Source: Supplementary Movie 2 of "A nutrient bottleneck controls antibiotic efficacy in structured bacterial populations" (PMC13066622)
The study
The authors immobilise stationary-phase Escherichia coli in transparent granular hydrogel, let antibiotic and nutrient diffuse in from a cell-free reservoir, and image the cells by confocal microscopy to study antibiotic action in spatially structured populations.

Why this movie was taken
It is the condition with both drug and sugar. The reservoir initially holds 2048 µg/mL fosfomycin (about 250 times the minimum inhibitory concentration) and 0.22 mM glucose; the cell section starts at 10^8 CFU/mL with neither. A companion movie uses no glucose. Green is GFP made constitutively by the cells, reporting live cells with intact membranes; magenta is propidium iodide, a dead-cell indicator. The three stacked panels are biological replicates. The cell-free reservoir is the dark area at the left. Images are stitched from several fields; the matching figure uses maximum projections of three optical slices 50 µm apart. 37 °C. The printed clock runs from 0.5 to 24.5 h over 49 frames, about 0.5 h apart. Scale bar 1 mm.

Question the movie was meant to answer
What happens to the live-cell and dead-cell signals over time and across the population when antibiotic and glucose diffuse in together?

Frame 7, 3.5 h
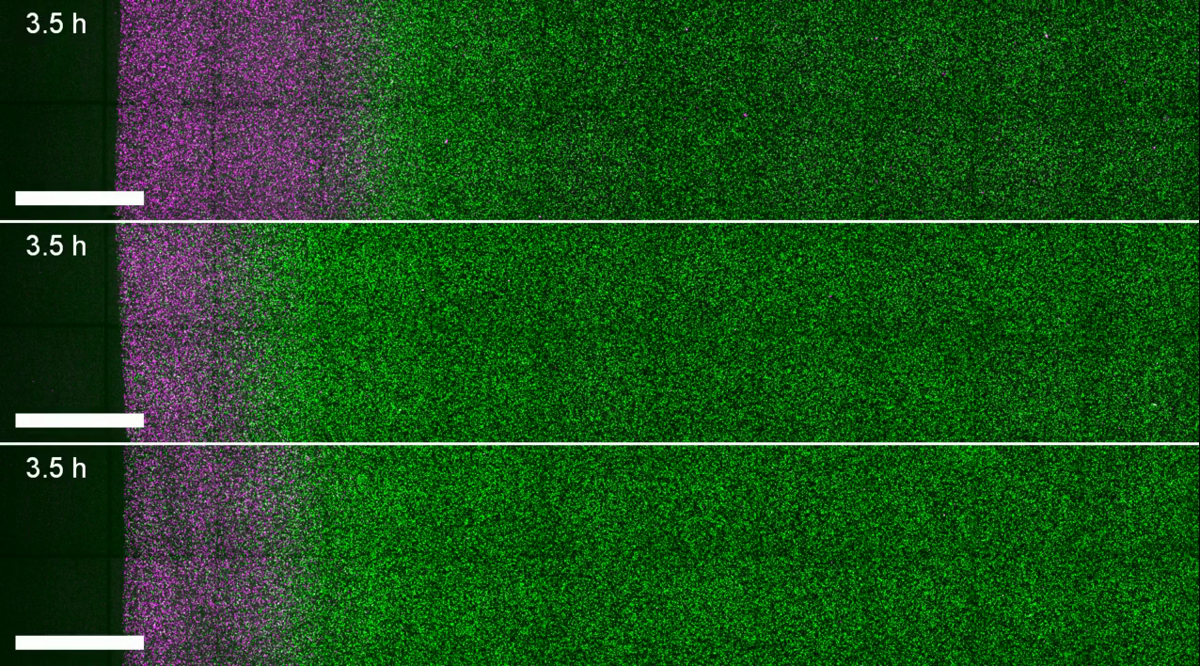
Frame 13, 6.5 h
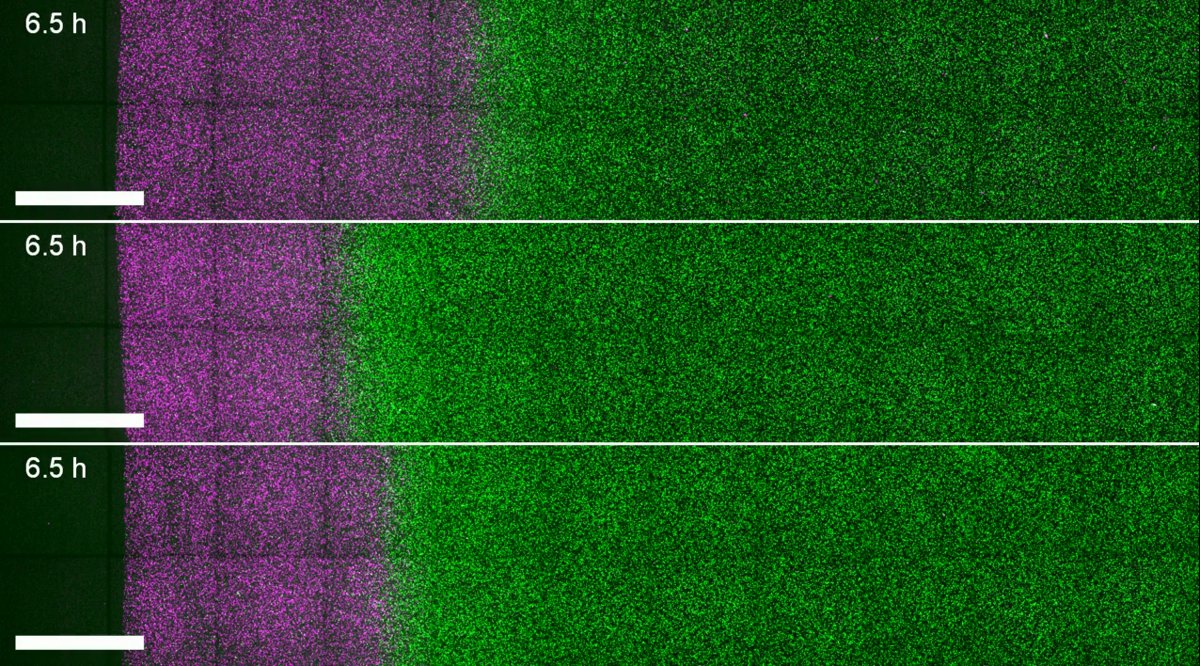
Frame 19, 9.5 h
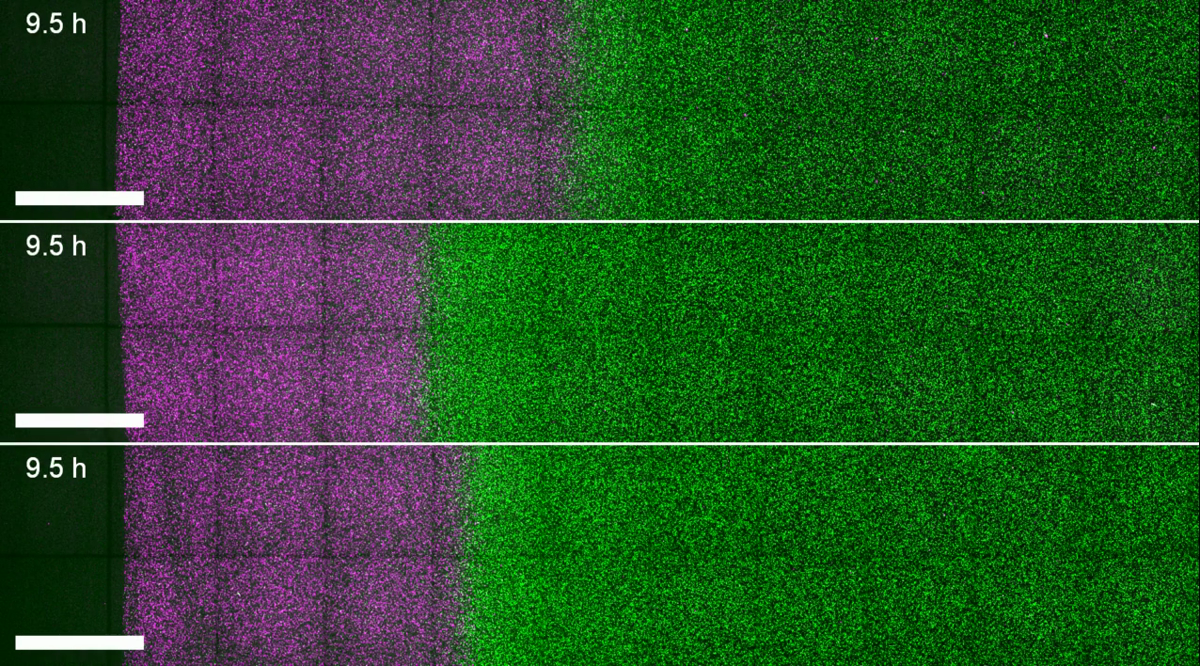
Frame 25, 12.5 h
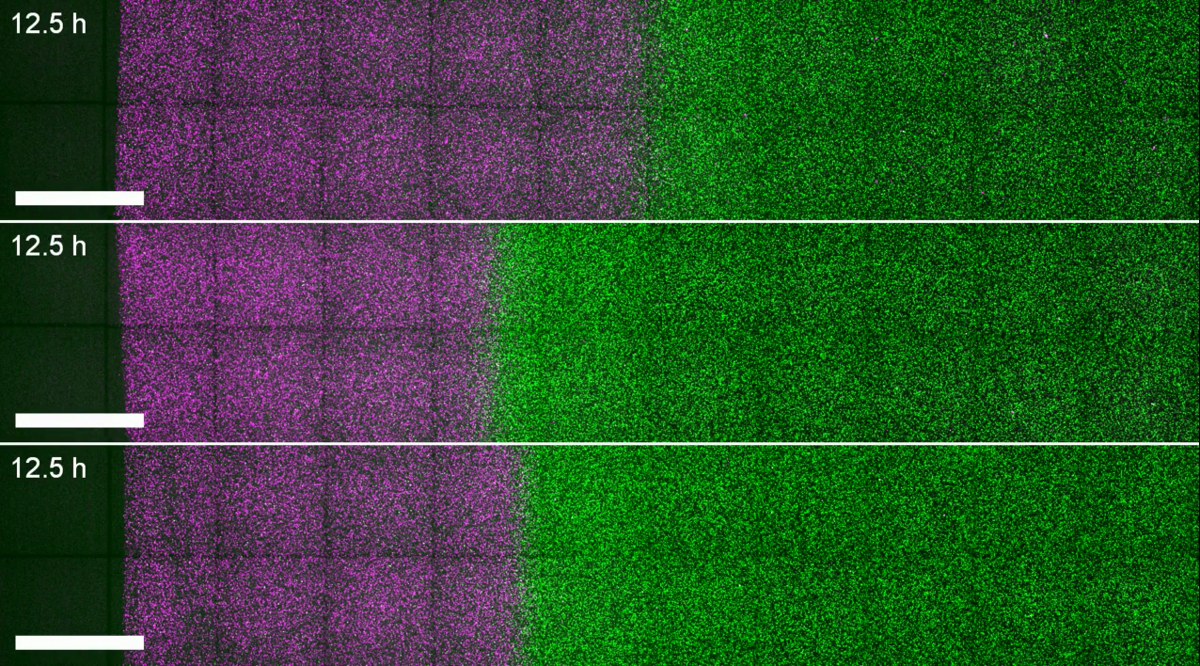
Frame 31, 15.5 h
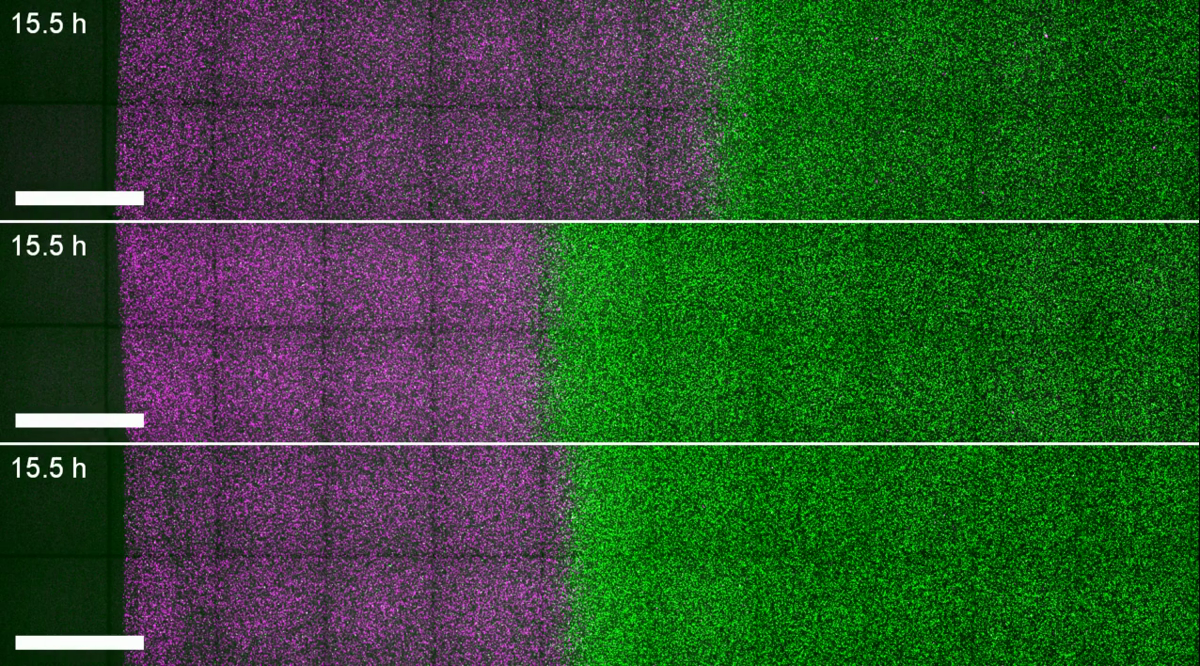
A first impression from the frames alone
Cells brighten in GFP for hours before they die, in a band that travels with the front. Seen: a GFP-bright band leads the front in every replicate. The layers it occupies later lose GFP and gain propidium iodide, so the brighter cells are the next to die. At under 0.2 mm/h, a band about 2 mm deep means brightening may start many hours before lysis. Known: fosfomycin blocks MurA, and protein synthesis can continue without wall precursors. Inference: trace glucose, or nutrients leaking from lysed neighbours, probably restarts protein synthesis or growth under drug. Oxygen is another option, since killing removes oxygen consumers and GFP needs oxygen to mature. Spilled GFP may add some signal.

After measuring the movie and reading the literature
Bacteria glow brighter before an advancing killing front
Trapped bacteria more than about 2 mm from the sugar-and-drug source glow brighter for hours before the killing front reaches them, a band the authors already plot and attribute to growth on the incoming sugar.

What could not be tested comes first. No opened movie gives this glucose dose without drug, cells are not resolved, and nothing separates incoming glucose from nutrients shed by dead neighbours or from oxygen. The cause is therefore inferred.

What is seen is firm. Starved E. coli in gel meet fosfomycin and a little glucose from one side. In 3 of 3 replicates the living layer just ahead of the killing front is 1.6-1.8 times its starting display value. At 2.5 mm or deeper, 30 of 30 sampled positions brighten by at least 15% over the no-glucose control, 2.5-18.5 h before propidium iodide half-rise, with GFP peaking 1.0-2.5 h before it. Within 1.5 mm only 1 of 15 does, so the reader's statement fails for cells killed early.

The band appears in 3 of 3 replicates with less drug and 3 of 3 with more glucose, though there in only 11 of 24 deep positions and weakly after blank subtraction. It is absent in 3 of 3 without glucose. It crosses fixed tile seams and is not saturated in the movie file.

Leaked GFP adds haze: the reservoir doubles in green. It is unlikely to be the main cause, because the dark floor between cells steps up across the front in 3 of 3 replicates, least in replicate 1.

The best explanation is that glucose restarts growth and protein synthesis before the drug kills. The authors say so: Fig. 3G draws the peak, Fig. S7A plots the band, and the review file calls it an 'enrichment zone' due to 'growing cells'. Running their equations gave a lead of hours that lengthens with time. Two results fit less well: the simulated front is slower than the measured one, and the simulated peak stays at 1.5. Also, local texture in the band grows no more than in the far field. Synthetic images show that added cells, or clipping with blur, could do this, so uniform brightening of each cell is not shown. Growth before lysis is known for beta-lactams.

One leftover is that peak GFP depends on when cells die: about 1.0x for deaths before 3.1 h and 1.9x raw, 1.6x blank-subtracted, after 13 h. Delayed GFP production in waking cells plus haze probably explains it; a changing growth threshold is possible but untested.

Verdict: a real observation beyond about 2 mm, with a plausible cause, already in the source paper. Low interest.

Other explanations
(1) Spilled GFP as main cause, 0.05; as contributor, likely. For: reservoir haze rises 17 to about 35-43 in this movie and stays near 18 without killing; blank subtraction removes about 40% of the excess. Against: the darkest-5% floor steps across the front in 3 of 3 replicates at 24.5 h (about 47 to 72, 47 to 84, 42 to 86, over about 0.3-0.6 mm; smallest in replicate 1); a protein diffusing from dying cells should not peak ahead of them with such a step. (2) Nutrients from lysed neighbours: main cause 0.08, contributor perhaps 0.3; untested, and the authors list recycling as unmodelled. (3) Oxygen relief with GFP maturation: main cause 0.05; untested. The no-glucose control shows only that glucose or killing is needed, so it does not exclude (2) or (3). (4) Imaging or display artefact: 0.02; band moves through fixed seams and is absent in Movie 1, though display compression may alter amplitude.

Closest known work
PMC13066622 (source, opened): same band, plotted and explained by growth on glucose. Left over: only that peak GFP depends on when cells die. PMC10333910, Kim 2023 (opened, passages): nearest outside paper; beta-lactam-treated E. coli elongate, total biomass rises, then falls as filaments lyse. Same growth-then-lysis logic; different drug, no spatial front. PMC9927147 (opened, passages): stationary-phase E. coli elongate under ampicillin at MIC but arrest within 2 h above MIC; partly against a simple carry-over to a 250x MIC dose, though drug and geometry differ.

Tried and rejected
Spilled GFP as main cause (floor step). Stitching, saturation, duplicates, control drift. Texture-gain test of per-cell brightening: no excess over far field; subpixel drift lowers correlation in many windows, and synthetic controls make it ambiguous, so it neither supports nor excludes brighter cells. An earlier depth-correlation pass gave 0.53 and 0.67 in two replicates because it included layers not yet killed; restricting to killed layers gave 0.97 and 0.96. A check was an empty placeholder. Single-cell segmentation impossible at this resolution.

